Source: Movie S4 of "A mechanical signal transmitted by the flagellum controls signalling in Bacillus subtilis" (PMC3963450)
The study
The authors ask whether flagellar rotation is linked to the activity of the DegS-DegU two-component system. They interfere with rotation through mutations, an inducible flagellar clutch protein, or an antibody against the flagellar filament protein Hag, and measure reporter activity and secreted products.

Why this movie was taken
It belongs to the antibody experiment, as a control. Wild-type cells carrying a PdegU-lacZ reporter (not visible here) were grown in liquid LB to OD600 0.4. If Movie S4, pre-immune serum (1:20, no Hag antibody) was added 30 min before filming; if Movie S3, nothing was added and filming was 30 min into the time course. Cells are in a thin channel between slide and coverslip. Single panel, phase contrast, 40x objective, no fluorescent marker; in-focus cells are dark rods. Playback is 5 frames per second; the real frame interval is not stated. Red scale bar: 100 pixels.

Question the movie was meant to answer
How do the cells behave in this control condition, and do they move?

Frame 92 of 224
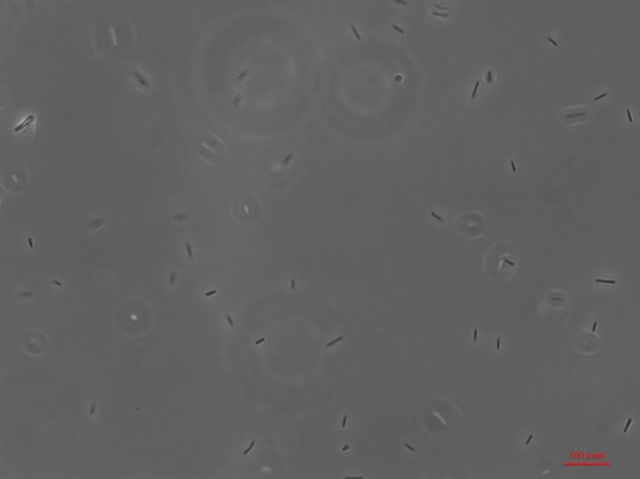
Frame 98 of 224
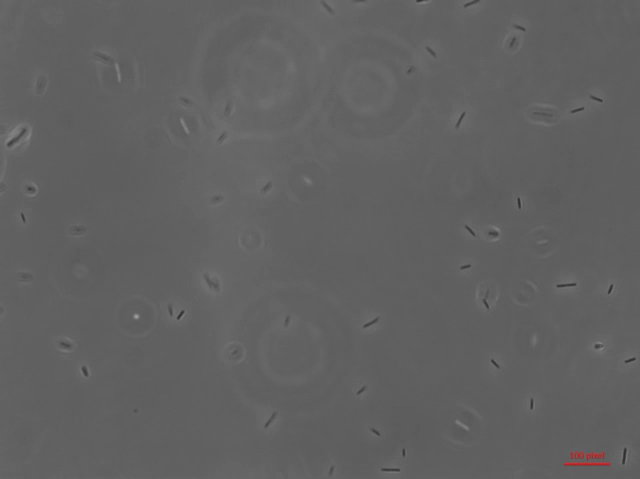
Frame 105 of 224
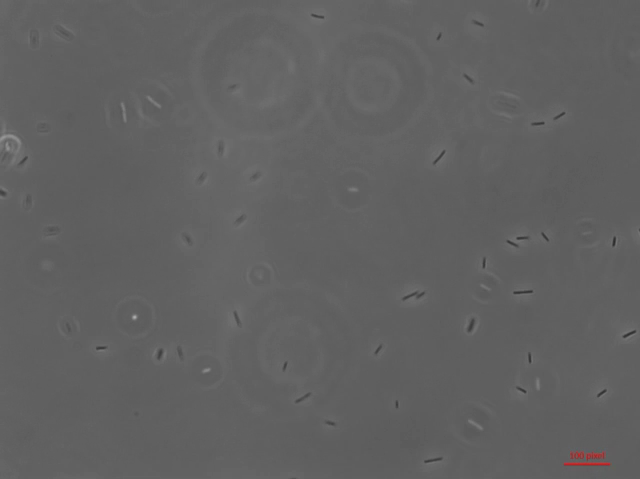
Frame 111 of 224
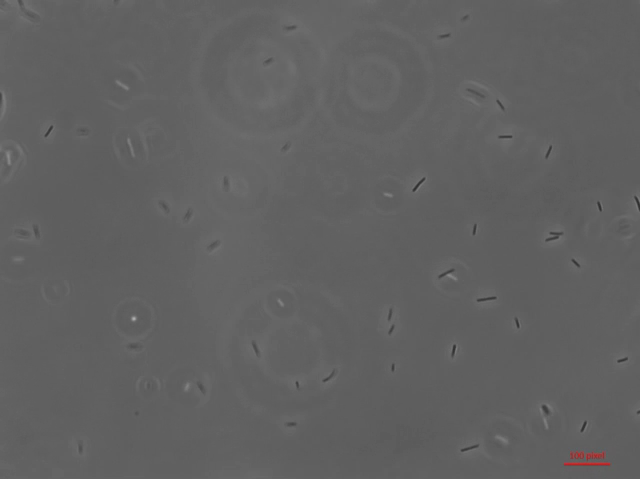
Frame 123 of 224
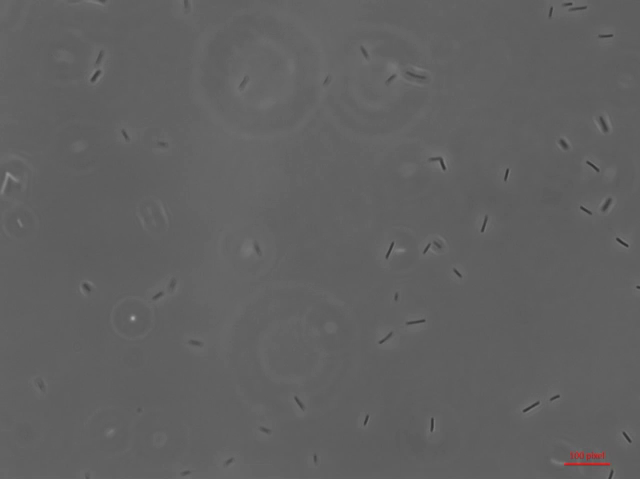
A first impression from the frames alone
One long cell appears to make a single tumble-free run for about 134 frames at almost constant speed. Linking positions across the contact sheets, the blurred long rod at upper right (about 90-105), the leftward long rod in the upper middle (123-153), and the rod that meets another tip to tip and descends the left side (190-224) fall on one smooth track. Steps stay near a quarter to a third of a body length per frame, giving a path of very roughly 35 lengths with no visible stop or sharp turn, even through close encounters. The notes treated these as separate cells. Tumbles interrupt runs in wild-type B. subtilis, so such persistence could mean a long cell whose many flagella keep the bundle together, a low tumble bias in this culture, or a very short real frame interval. The linkage and estimates are mine; the cause is a guess.

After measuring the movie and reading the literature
One long run, but shorter neighbours do likewise
One long bacterium really does swim across the view without stopping, but several shorter cells in the same movie do the same, so the run looks normal for this culture and is not shown to depend on the cell being long.

The first reader joined three glimpses of a long rod into one track, and this is correct. The rod enters at the right edge near frame 78 and can be followed to frame 224. A small cell crosses its tail near frame 129 and a second long rod meets it tip to tip at 192-196; neither causes a swap, a stop or a sharp turn. Over 141 frames it moves 5.5 px per frame, about a quarter of its length, along roughly 38 body lengths, and its heading never changes by more than 25 degrees within an eight-frame window. The path does bend by 112 degrees overall.

What cannot be settled comes next: neither the passages read in the paper nor its supplement gives the recording interval, and no mutant or flagellar stain was filmed. So the run's true duration and its cause are untested.

The idea that the long body is responsible is not supported, though a modest effect is not excluded. Eleven tracks last at least 100 frames and eight belong to shorter cells. On a close check seven of those eight hold a single cell without a visible stop; one may be a swap. More than half of the tracks have less heading scatter than the target. Long rods do show somewhat less scatter and fewer mild turns, but the differences are not significant (p = 0.11 to 0.24).

Sharp turns are rare among the tracked cells. Two turns above 50 degrees and 32 above 35 degrees were found in 6,493 cell-frames, while the detector found at least 116 of 117 inserted 90-degree turns. Tracking can break at a tumble, so I looked at all 39 unexplained track ends: most are crossings, contacts or defocus, and about ten look like real turns. If all 39 were tumbles, a cell would still have a 43% chance of passing 141 frames without one; counting every milder turn too leaves 21%. Such a run is expected among this many cells.

The bend has a plausible reading. Here 64 of 81 tracks curve anticlockwise, in sd3 60 of 78, in sd1 only 13 of 43. A shared hand within a movie suits swimming near one wall of the channel, but wall distance was not measured.

With an assumed camera pixel and published speeds the run would last 9-15 s, which would hint at few tumbles. Long straight runs and circling are already described for this species, and other workers used a surfactin mutant because B. subtilis circled. The source paper's Fig. 7 and supplement show no tracks. I score the finding as real but ordinary.

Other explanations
1. Long cell whose flagella stabilise the bundle (about 8% as main cause). For: long rods show lower median heading scatter (8.9 vs 11.9 degrees) and fewer turns over 35 degrees (1 in 1,132 vs 17 in 4,316 cell-frames). Against: neither difference is significant (Mann-Whitney p = 0.11, 16 vs 56 tracks; Fisher p = 0.15; Spearman p = 0.24), and 7 verified long runs belong to shorter cells. A modest length effect is not excluded. 
2. Culture-wide low tumble bias, for example from surfactin (about 40% as a contributor; overlaps with the best explanation). For: few sharp turns in all three motile movies by the automatic count, also without serum. Against: unknown frame interval; small-angle or out-of-plane tumbles are missed; nothing was manipulated.
3. Short frame interval, so the run lasts an ordinary few seconds or less (about 40%; not separable from 2). 
4. Identity swap or missed stop in the target (under 3%): against, checks. 
5. Bulk flow (under 2%): cells move in all directions, a second long rod passes the opposite way, the end-on cell stays still, and the dot drifts 0.5 px/frame. 
6. Selection by focal slab and field edges: real for every track (92 ends at edges, 12 by defocus), making this cell conspicuous.

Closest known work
Nearest: PMC9069135 (opened by passages) sorts B. subtilis tracks into long straight runs, helical, circular and run-and-tumble. Same: runs without tumbles and circling exist in this species. Differs: temperature study by holography.
PMC7298715 (opened by passages): B. subtilis median tumble bias 0.24 in liquid and 0.048 from swarms, 18.6 vs 31 um/s, measured in a srfA (surfactin) mutant, chosen because B. subtilis also displayed circular trajectories; also says of P. mirabilis that 'long cells do not tumble'. Differs: the liquid value of 0.24 speaks against a generally tumble-free culture, though in that mutant.
PMC5435708 (opened by passages): E. coli elongated with cephalexin keep heading longer (1.2 to 41 s) with smaller tumble angles. Differs: species and drug; here no significant length effect.
PMC7940165 (opened by passages): simulations of elongated B. subtilis-like, non-tumbling cells; no run-length data in the passages read.
Left as new: only this one example.

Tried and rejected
Threshold tracking split the target at defocus; a rod matched filter replaced it. The first event count (13) was dominated by one object at the top edge (10) and a V-shaped pair, removed by a speed filter. Automatic rejoining of broken tracks often joined different cells at crossings, so track ends were viewed. The Brownian clock was too uncertain. Length dependence came out not significant in three tests. One of the eight supporting short-cell tracks was dropped after a possible swap. Searches found no report of this particular case.

